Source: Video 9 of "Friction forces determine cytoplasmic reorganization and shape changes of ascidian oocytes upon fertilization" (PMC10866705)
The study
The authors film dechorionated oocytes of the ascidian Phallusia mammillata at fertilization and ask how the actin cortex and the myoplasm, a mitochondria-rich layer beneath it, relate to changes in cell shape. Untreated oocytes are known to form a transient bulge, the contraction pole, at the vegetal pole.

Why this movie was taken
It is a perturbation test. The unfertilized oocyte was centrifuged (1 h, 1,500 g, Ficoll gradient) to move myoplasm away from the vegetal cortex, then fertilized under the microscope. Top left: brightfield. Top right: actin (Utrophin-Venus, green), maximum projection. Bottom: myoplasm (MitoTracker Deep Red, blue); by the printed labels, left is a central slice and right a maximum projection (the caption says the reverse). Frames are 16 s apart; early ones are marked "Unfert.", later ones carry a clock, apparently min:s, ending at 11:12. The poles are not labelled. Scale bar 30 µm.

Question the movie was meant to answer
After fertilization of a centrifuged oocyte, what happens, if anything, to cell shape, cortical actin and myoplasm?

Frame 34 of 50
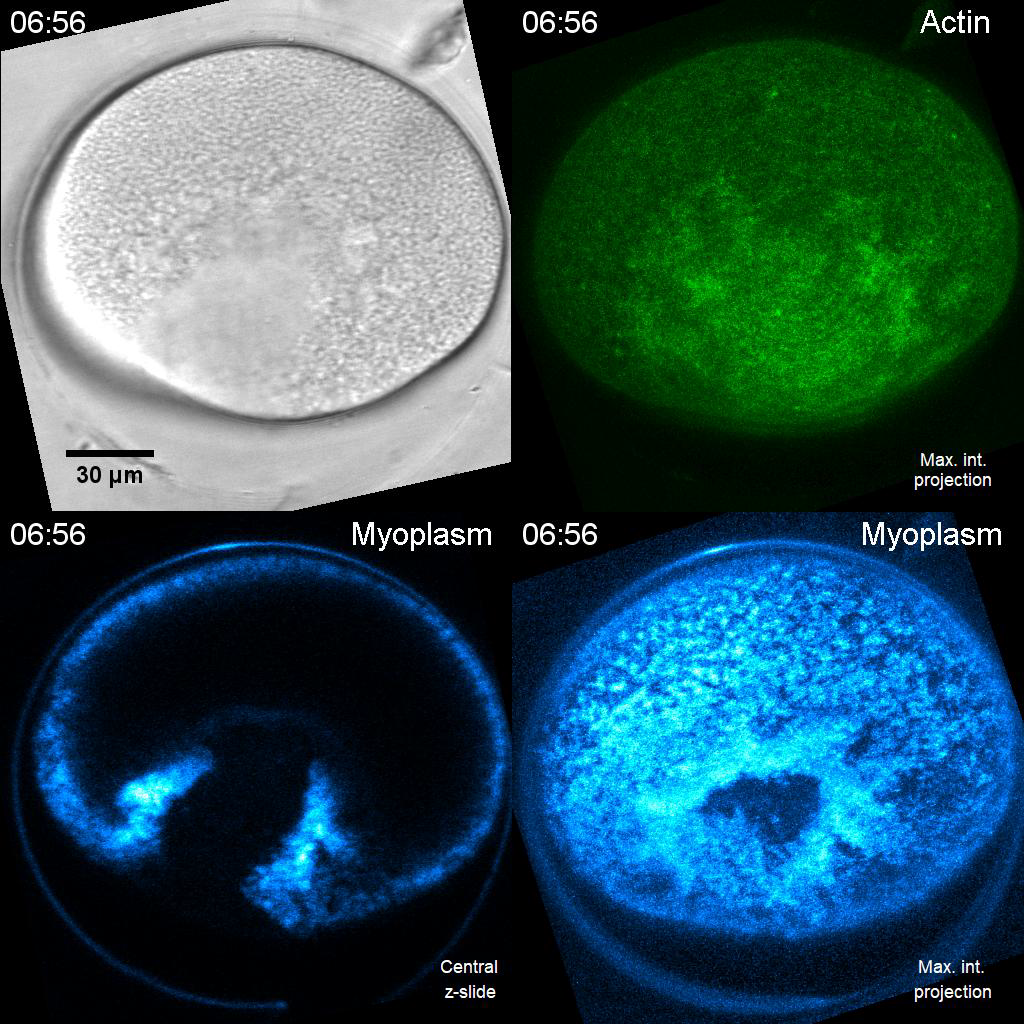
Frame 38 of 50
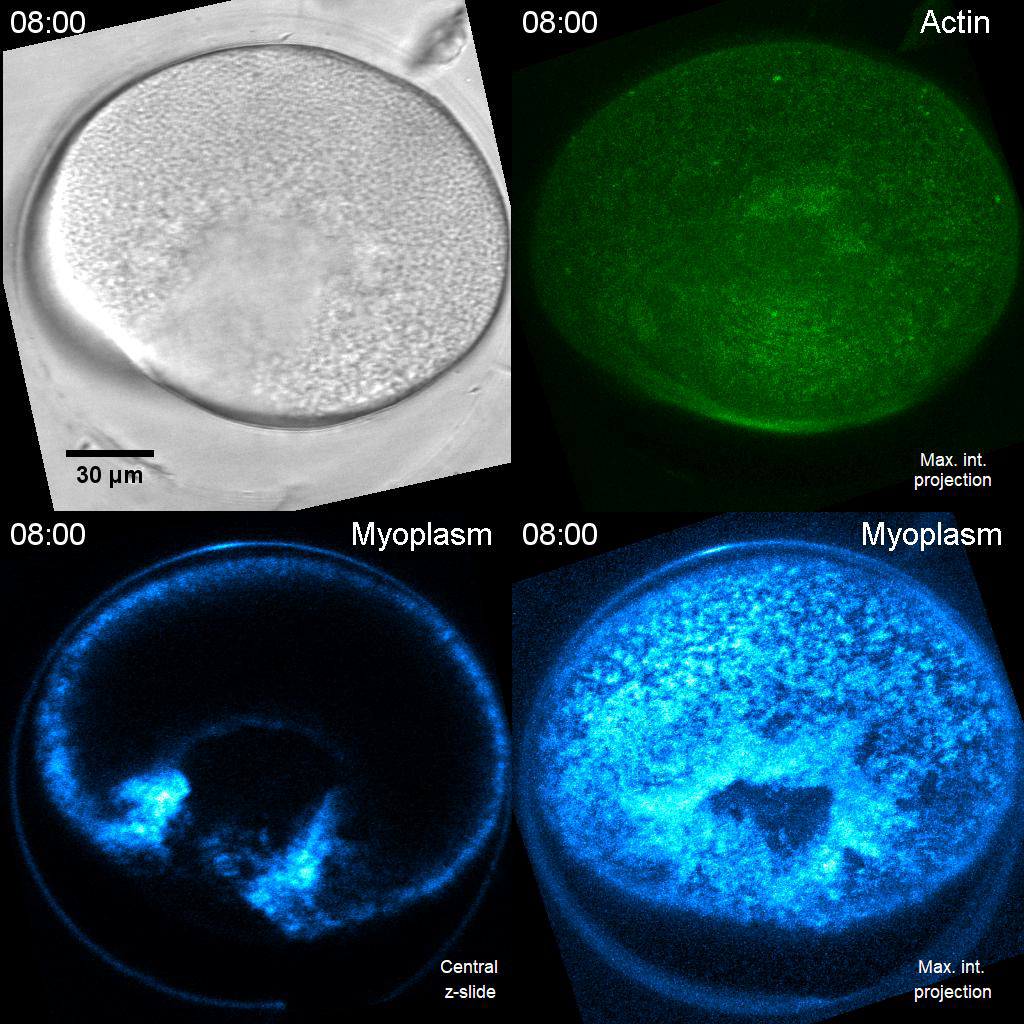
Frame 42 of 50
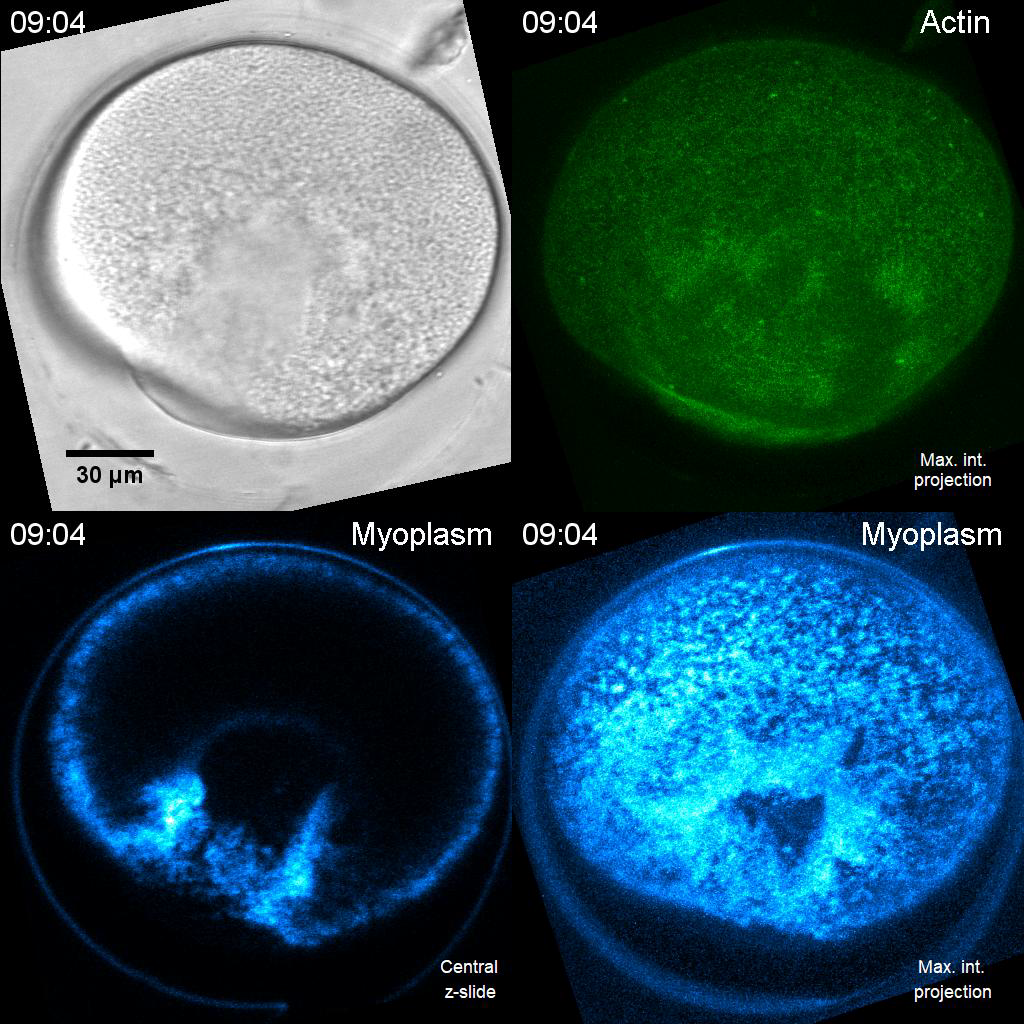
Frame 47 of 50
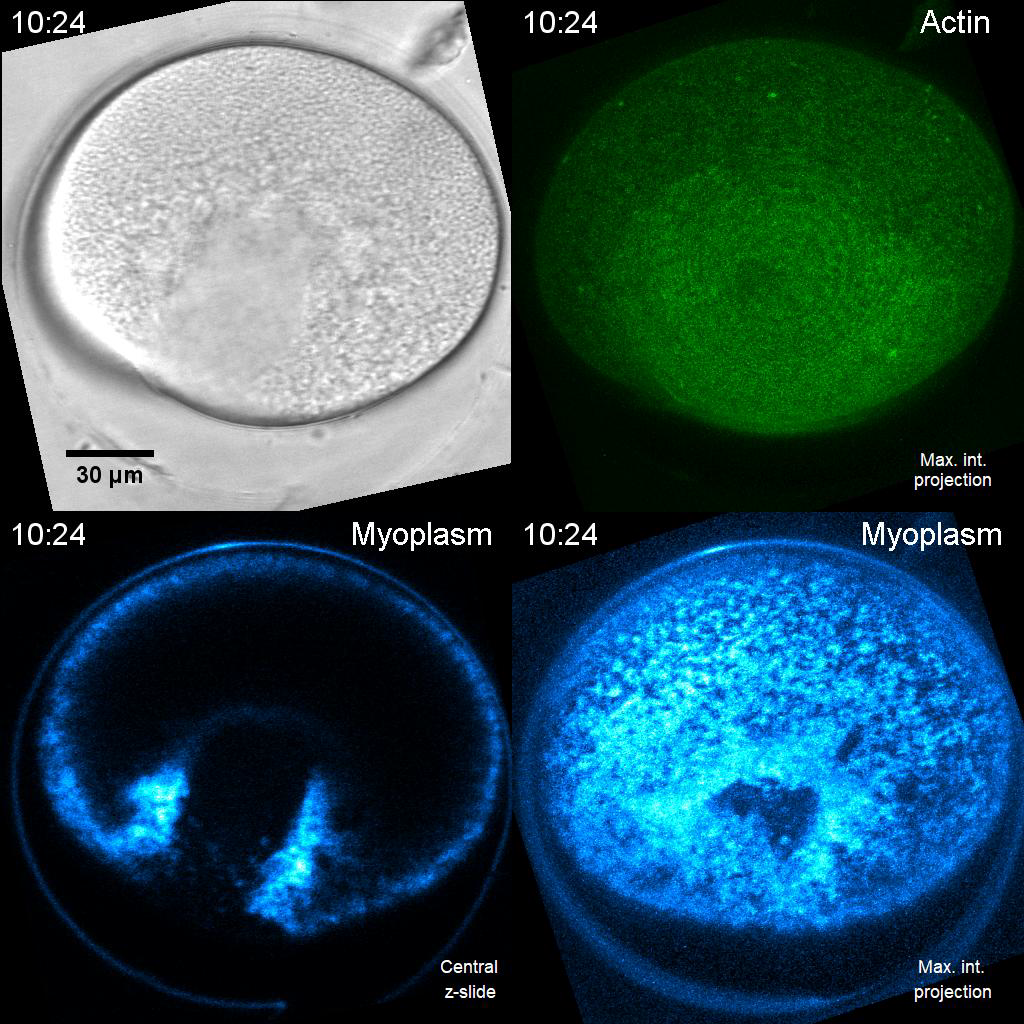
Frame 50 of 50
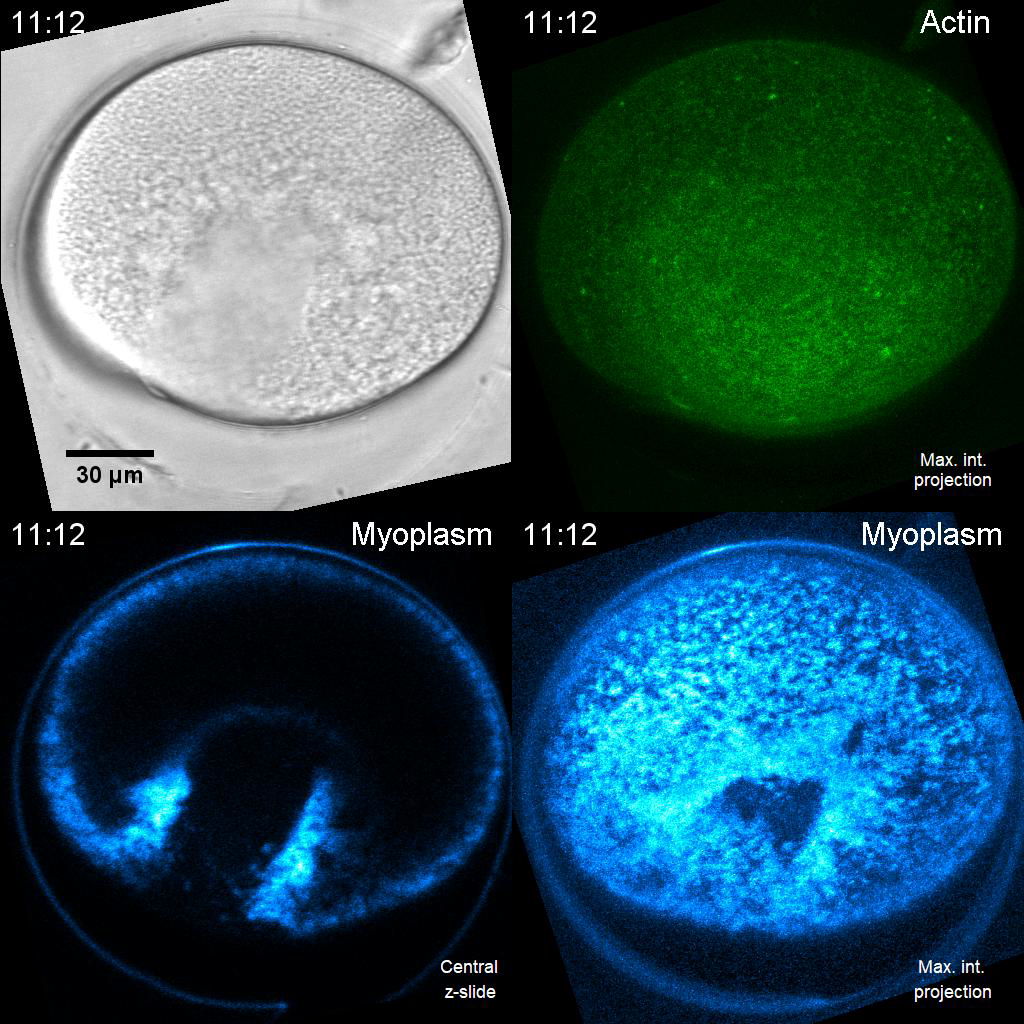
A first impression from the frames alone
A transient actin band sweeps toward the gap-side apex, like a surface contraction wave. Seen: an actin patch over the cell's middle at 08:00 is followed by a broad arc at 08:32, which with the apical rim nearly encircles an actin-poor zone. The arc lies progressively closer to the apex at 08:48 and 09:04, then breaks into patches. The cell narrows and lengthens slightly over the same period. Established: starfish and frog oocytes show travelling cortical actin or contraction waves around meiotic or mitotic transitions. Inference: this may be a cell-cycle or calcium-triggered wave closing on the vegetal side, distinct from the sperm-triggered contraction. With 16 s sampling and only one visible face, it may instead be successive local assembly, not a moving front.

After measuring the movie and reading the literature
Late actin arc unevenly closes on egg's vegetal side
About eight minutes after fertilization, as the first actin cap fades, a broken arc of actin appears across the middle of one centrifuged sea-squirt egg and shifts unevenly toward its vegetal end, and three untreated eggs in the same paper show a late second rise of actin at that end, but whether it is a true travelling wave is not proven.

What did not work comes first. No test here proves a travelling wave. My order test gave mostly inward values in the arc's frames, but quiet frames also gave some equally strong ones; the angle-order test in untreated egg SV3 failed the same way; in SV7 it held pooled and on the left, not on the right. Calcium, Rho and spindle were not imaged, only one centrifuged egg was filmed, and separating flow from wave failed its positive control.

What is seen is nevertheless real. After fertilization actin gathers on the vegetal side and fades to its minimum at 8:00. A patch then lights at mid-cell, extends into a broken arc and, with the apical rim, encloses a darker zone that keeps a remnant of the old domain. The central ridge shifts vegetally by about 60 px in 80-96 s, about 15 um/min in projection, and the opposite limb moves inward; one strip retreats, and rows brighten together. It is an uneven closure, not a clean sweep. Rotation or drift is too small to explain it: the myoplasm moves about 8 px and opposite limbs converge.

The cell lengthens slightly until frame 45, then recoils. A clear lobe swells meanwhile and is resorbed as actin refills the vegetal half. The authors call this lobe a 'pseudo-CP'.

The firmest comparison is with untreated eggs. In 3 of 3 fertilized actin movies, vegetal actin fades and then rebounds; the rebound is 12-19 grey levels per frame in SV7 and SV3, against at most 0.2 in quiet windows, and 6.5 in SV4. In SV7 and SV3 the egg elongates before the rebound and rounds after it. So a late cortical pulse is not peculiar to centrifugation, though the paper's averaged actin and myosin plots show no clear second pulse. The arc-and-hole pattern was not seen in the one comparable projection, so it may be specific to this egg.

The best reading is a late cortical contraction pulse. Its link to meiosis I exit is inferred from polar bodies in control movies; none was found in this cell. The nearest opened paper, on starfish, describes a vegetal-to-animal wave at 42 um/min. The source shows this cell's aftermath and an unmarked late flow stripe (Figs 6a, 2c), and plots late elongation (Fig. 1b), but the passages read describe no second wave. Older ascidian calcium-wave work may already cover it and was not reachable. Verdict: observation confirmed, wave reading partly supported, a new case of a known kind at modest interest.

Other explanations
1) Material cortical flow or contracting ring carrying actin (about 35%). For: projected speed is within the paper's flow range (scale to 20 um/min). Against: ridge moves about 60 px, myoplasm about 8, but cortex is said to slide over myoplasm, and actin tracking had no working positive control. 2) Successive local assembly without a front (about 35%). For: retreating strip, simultaneous rows, fragments, non-specific order test. Against: smooth inward shift of the central ridge and two sectors. 3) Rotation or stage drift (<5%): myoplasm and puncta move only a few px; opposite limbs converge. 4) Projection, focus or bleaching (<5%): patches brighten at the cell's minimum mean; geometry may exaggerate the apical rim. 5) Centrifugation-only damage or blebbing (about 20% for the arc-and-hole pattern, as it was not seen in SV4). For: lobe in this cell. Against: late rebound in 3 of 3 untreated eggs. Rivals can coexist.

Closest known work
PMC5636809 (opened): starfish meiosis I-exit surface contraction wave, a travelling actomyosin band, RhoA-driven as cdk1 falls, 42.4 um/min, vegetal to animal. Same: transient actomyosin band and shape change near meiosis I exit (timing here inferred). Differs: here the vegetal pole rises late; mechanism and clean travel untested. PMC10866705 (opened): source, same cell. PMC8884010 (opened by keyword): fixed ascidian eggs, F-actin at the vegetal pole to at least 30 mpf; no wave passage found. PMC6264906, PMC4905281, PMC9206115, PMC4227238: search summaries only. Older ascidian work on repetitive calcium waves and contractions (Roegiers, Sardet, McDougall, Dumollard) is recalled only; four searches plus a check did not return it, so it may already cover this. What is left as new: the late vegetal actin rebound in these untreated eggs and the arc in one centrifuged egg, undescribed in the passages read.

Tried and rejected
Row upstroke order in the main movie (p 0.055, coarse). Radial peak-order test: failed its quiet-window null. SV3 angle-order test: failed its quiet-window null. Actin template matching to separate flow from wave: failed on known fast flow. Polar body search in main brightfield: nothing found. Frozen frames found in SV4 (41-47) and SV3 (42-49) and dropped; the timing code dropped SV3 41-49. Not possible here: calcium, RhoA or spindle imaging, faster sampling, a second centrifuged oocyte.

